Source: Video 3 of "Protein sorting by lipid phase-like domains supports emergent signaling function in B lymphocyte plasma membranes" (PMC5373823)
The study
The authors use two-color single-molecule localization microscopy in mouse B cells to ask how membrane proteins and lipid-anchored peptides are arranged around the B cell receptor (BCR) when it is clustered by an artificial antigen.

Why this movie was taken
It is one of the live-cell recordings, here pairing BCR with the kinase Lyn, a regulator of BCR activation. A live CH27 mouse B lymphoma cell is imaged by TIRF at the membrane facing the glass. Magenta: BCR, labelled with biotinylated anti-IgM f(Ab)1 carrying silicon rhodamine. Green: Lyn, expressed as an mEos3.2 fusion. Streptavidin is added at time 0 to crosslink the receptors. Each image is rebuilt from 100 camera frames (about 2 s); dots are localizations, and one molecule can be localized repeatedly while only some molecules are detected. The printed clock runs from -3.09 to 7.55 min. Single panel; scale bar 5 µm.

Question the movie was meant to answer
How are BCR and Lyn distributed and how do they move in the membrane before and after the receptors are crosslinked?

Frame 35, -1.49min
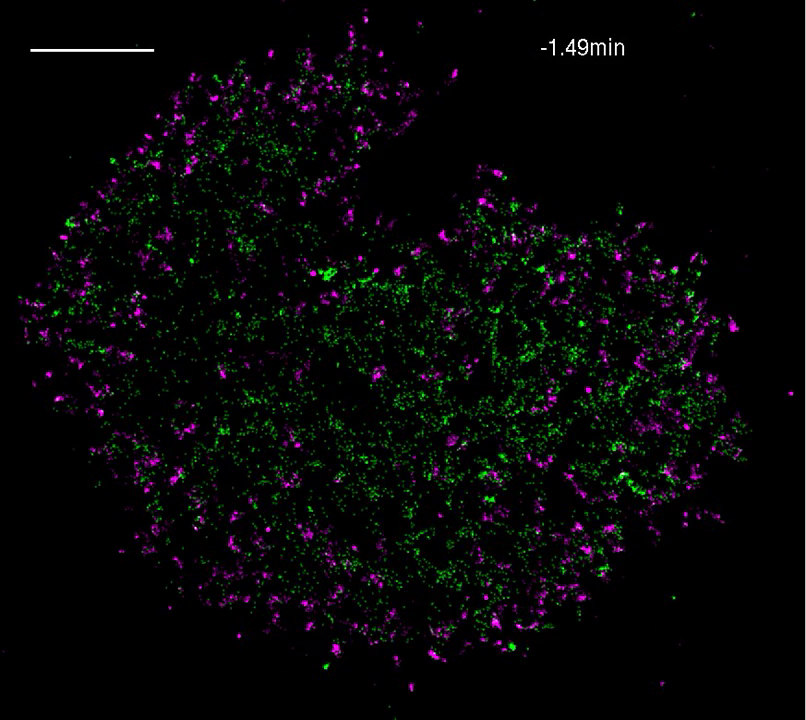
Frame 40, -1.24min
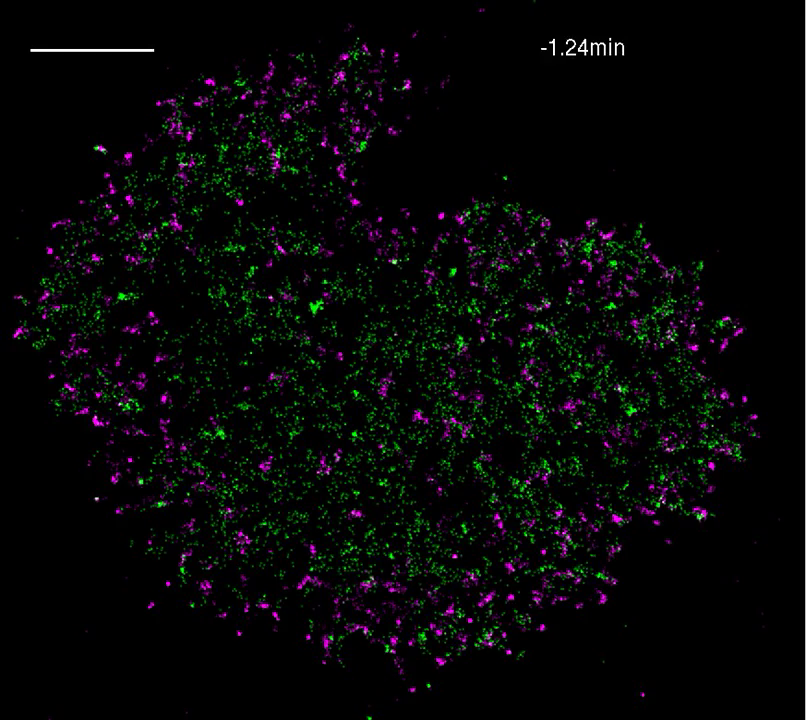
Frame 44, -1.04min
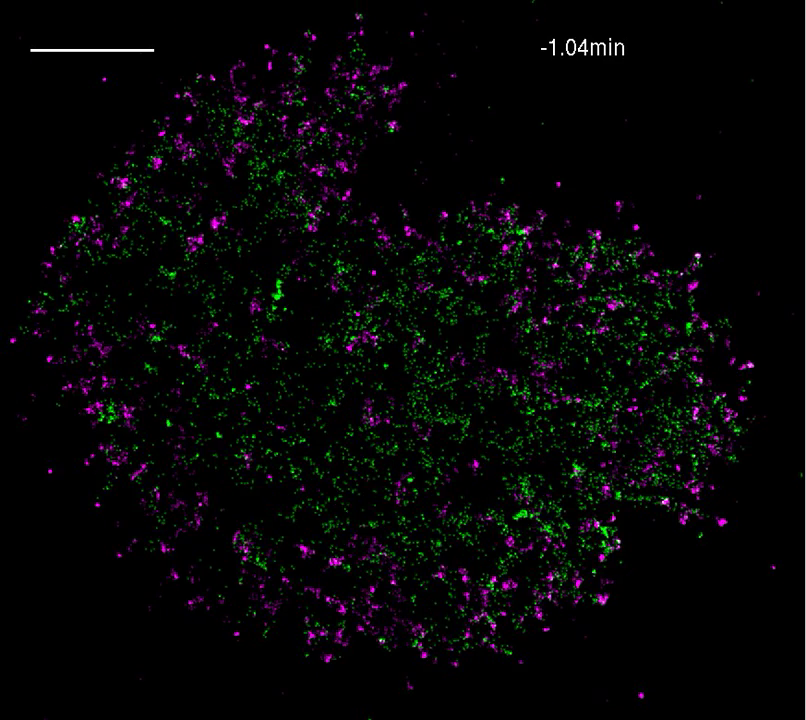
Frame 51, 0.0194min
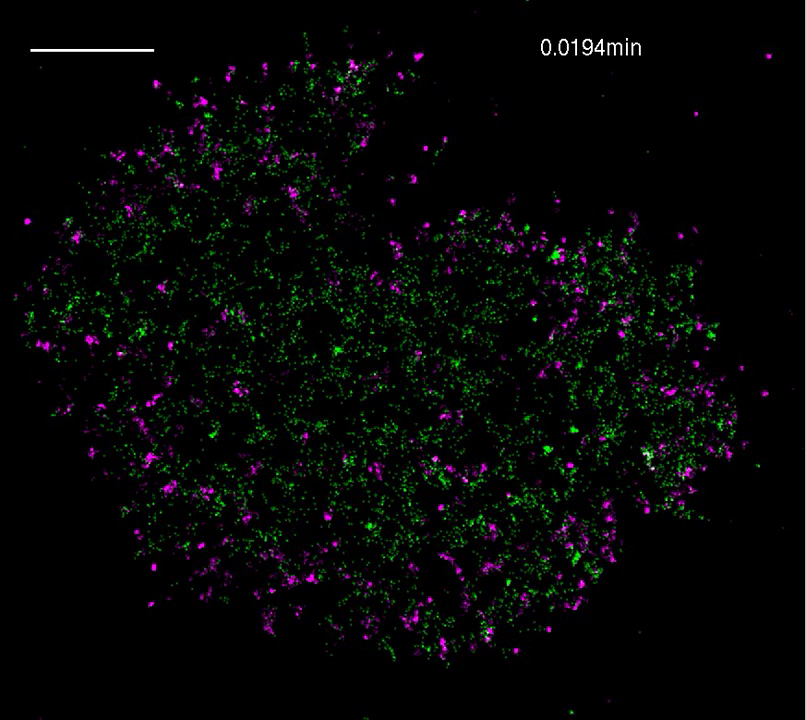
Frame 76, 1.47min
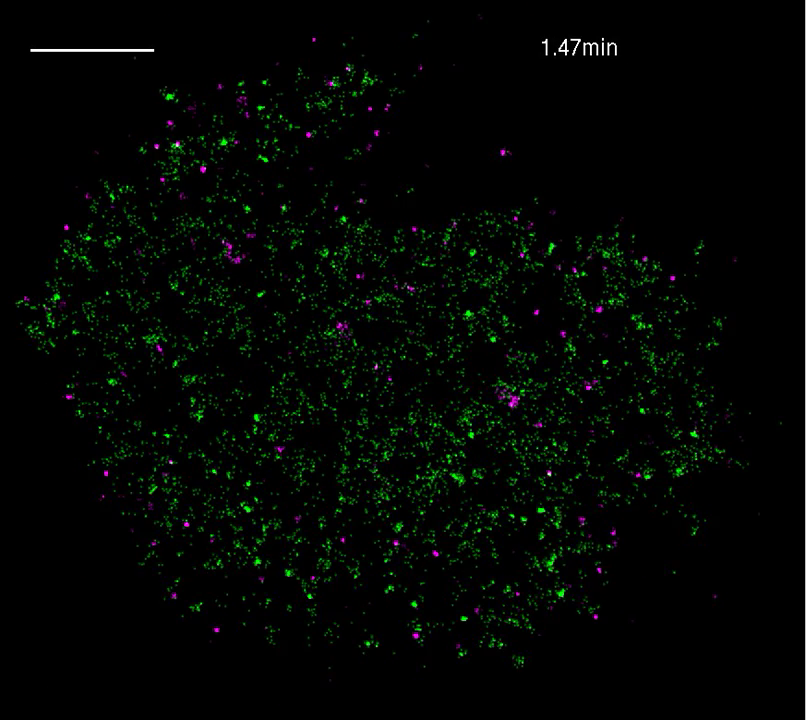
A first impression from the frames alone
The wandering Lyn bodies largely disappear in the same minute that BCR stops moving. Before streptavidin, compact Lyn concentrations about half a micrometre wide wander, pause and change outline, mostly without BCR. Some are still present at the left and right sides at 0.294 min (frame 57). They are scarce by about 1 min, falling from roughly 4 to 1 per image, while BCR comes to a near halt. Earlier notes report the same loss for the PM and TM probes in other cells, so the change is not specific to Lyn and may be a cell-wide membrane response. Inference: BCR crosslinking may stop or detach endosomes near the membrane, or smooth moving folds and ruffles through a change in cortical actin. Adding fluid, a focus shift or a change in mEos photoconversion could also cause it.

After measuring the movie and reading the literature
Roaming membrane-protein clumps become rare around receptor crosslinking
In 3 of 3 filmed B cells, half-micrometre clumps of membrane-anchored proteins that roam near the lower surface become rare around the time the B cell receptors are crosslinked; the clumps carry little surface receptor, but no mock addition was filmed and the loss may begin before crosslinking, so the cause is untested.

What cannot be said comes first. No mock addition, organelle marker or usable focus reference exists, so the cause is untested. Only three cells were filmed, one per probe.

What is seen: before streptavidin, Lyn forms irregular clumps about half a micrometre across that move roughly 0.4 µm per image. They exceed chance: 19 tracks of at least three images against 3 when frame order is shuffled. Around streptavidin addition they become rare, from 5.6 to 2.1 per image by a step fit, and excess tracks fall from 0.36 to 0.04 per image. Green signal falls only about 10%, density-matched frames still show 5.32 against 2.74, and compact Lyn spots increase. The larger the clump, the stronger the loss.

The loss repeats in 2 of 2 other live movies, with the Lyn anchor PM and the transmembrane peptide TM, so 3 of 3 cells. It is not specific to Lyn.

Timing is weaker than the title suggests. The main movie has no images for 46 s around the addition. A plateau-then-decay model puts onset before printed zero in two of three movies (main -1.15 min, range -2.0 to 0.0; Video 2 -0.75, range -1.35 to -0.45) and after it in Video 1 (0.15). Both early onsets overlap imaging gaps, but Video 2 bodies may already be fewer just before its BCR clouds enlarge.

What are the clumps? One image away, green is raised 36-64% and surface-labelled BCR 2-10% in all three cells. The same measure detects BCR persistence at BCR clumps (1.27-1.55). Folded surface membrane should raise both, so internal carriers are favoured. An exception is Video 1 early after stimulation, where bodies do carry BCR.

Why do they go? A cell response is my first choice, narrowly. Fluid or focus change is the main rival; focus correction was on, and bodies stayed few when Video 2's density recovered. Simple bleaching fits worse than plateau-then-decay in 3 of 3. Threshold-free correlations did not show the loss.

The paper does not report this in the passages and figures opened; it says PM and TM do not change dramatically, and its live figures pool post-antigen data. Nearest is ruffle loss after soluble antigen. The same lab's BCR and Lyn slowing explains the compact spots, not the missing clumps.

Decisive tests: mock or biotin-blocked streptavidin, with endosome markers.

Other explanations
FLUID ADDITION, FOCUS OR TIRF-DEPTH CHANGE (35% as cause). For: every addition is a disturbance; onset can precede zero in 2 of 3 movies; main and Video 2 have imaging gaps near addition; green density jumps in Videos 1-2; main edge/centre ratio 0.53 to 0.39; deeper objects go first. Against: Z-drift correction was on; main green fell only about 10%; compact spots rose; in Video 2 density recovered to 12.4-13.5 while bodies stayed near 5. Not excluded; no focus reference available.

BLEACHING OF A NON-RENEWED POOL, OR 405 nm CHANGE (15% as cause). For: in Video 1 an exponential from the first frame beats a step (negative log-likelihood 306 against 317), and real-clock exponentials are close to the step in main (372.2 against 370.9) and slightly better in Video 2 (423.0 against 426.1). Against: plateau-then-decay beats the exponential in 3 of 3 (367.8 against 372.2; 299.2 against 305.5; 390.7 against 423.0; one extra parameter); Video 2 rises over frames 1-30. 405 nm settings per block unknown.

SURFACE FOLDS OR RUFFLES (25% as identity). For: B-cell ruffles shrink after soluble antigen; all three probes affected; same-frame BCR is raised 1.20-1.35, though bleed-through could give this; a weak BCR-green lag-1 correlation exists. Against: neighbouring-image BCR excess only 2-10%; bodies not concentrated at the edge (11% within 1.5 µm against 18% of green, main).

SINGLE-MOLECULE CLUMPING as in the captions (5% as sole identity). Explains compact spots; contributes to the lag-1 green excess (compact spots 1.12-1.24), but not tracks of 5-7 images above shuffled controls.

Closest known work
NEAREST: PMC11502673 (passages opened). Mouse B lymphoma cells; SNX5-rich ruffles become less extensive after soluble antigen. Same: dynamic membrane structures lost with antigen. Differs: ruffles in epifluorescence at 1-min intervals and at 10 min. Left as new: BCR-poor Lyn, PM and TM bodies in TIRF becoming rare within about 1-2 min of crosslinking, in 3 of 3 cells.

PMC4467025 (passages opened): same lab, CH27, Lyn-mEos3.2 and BCR, soluble streptavidin. BCR slows markedly, Lyn less; slow Lyn 9% to 25%. Explains BCR slowing and extra compact spots; wandering bodies not mentioned in the passages read.

PMC5524651, PMC5428707 (abstracts only): Src-family kinases, including Lyn, occupy endomembranes. PMC9351708, PMC6978525 (abstracts only): BCR signalling, actin and BCR mobility.

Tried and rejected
A check crashed for memory; its threshold mixed compact spots with bodies. Checks included the printed clock in Videos 1-2 (false tracks on letters, seen); counts and tracks were redone masked. My earlier statement that Video 2's loss follows the BCR response was too strong and is withdrawn: fitted onset is earlier. Threshold-free lag correlations did not confirm the loss: green lag-1 changed little (main 0.054 before, 0.057 early, 0.043 mid, 0.075 late; also); they mix bodies with static structure and single-molecule persistence. Same-frame BCR overlap was set aside because of colour and emission bleed-through. Spot amplitude was not used. Off-cell spots and fixed-dot focus reference were unusable.

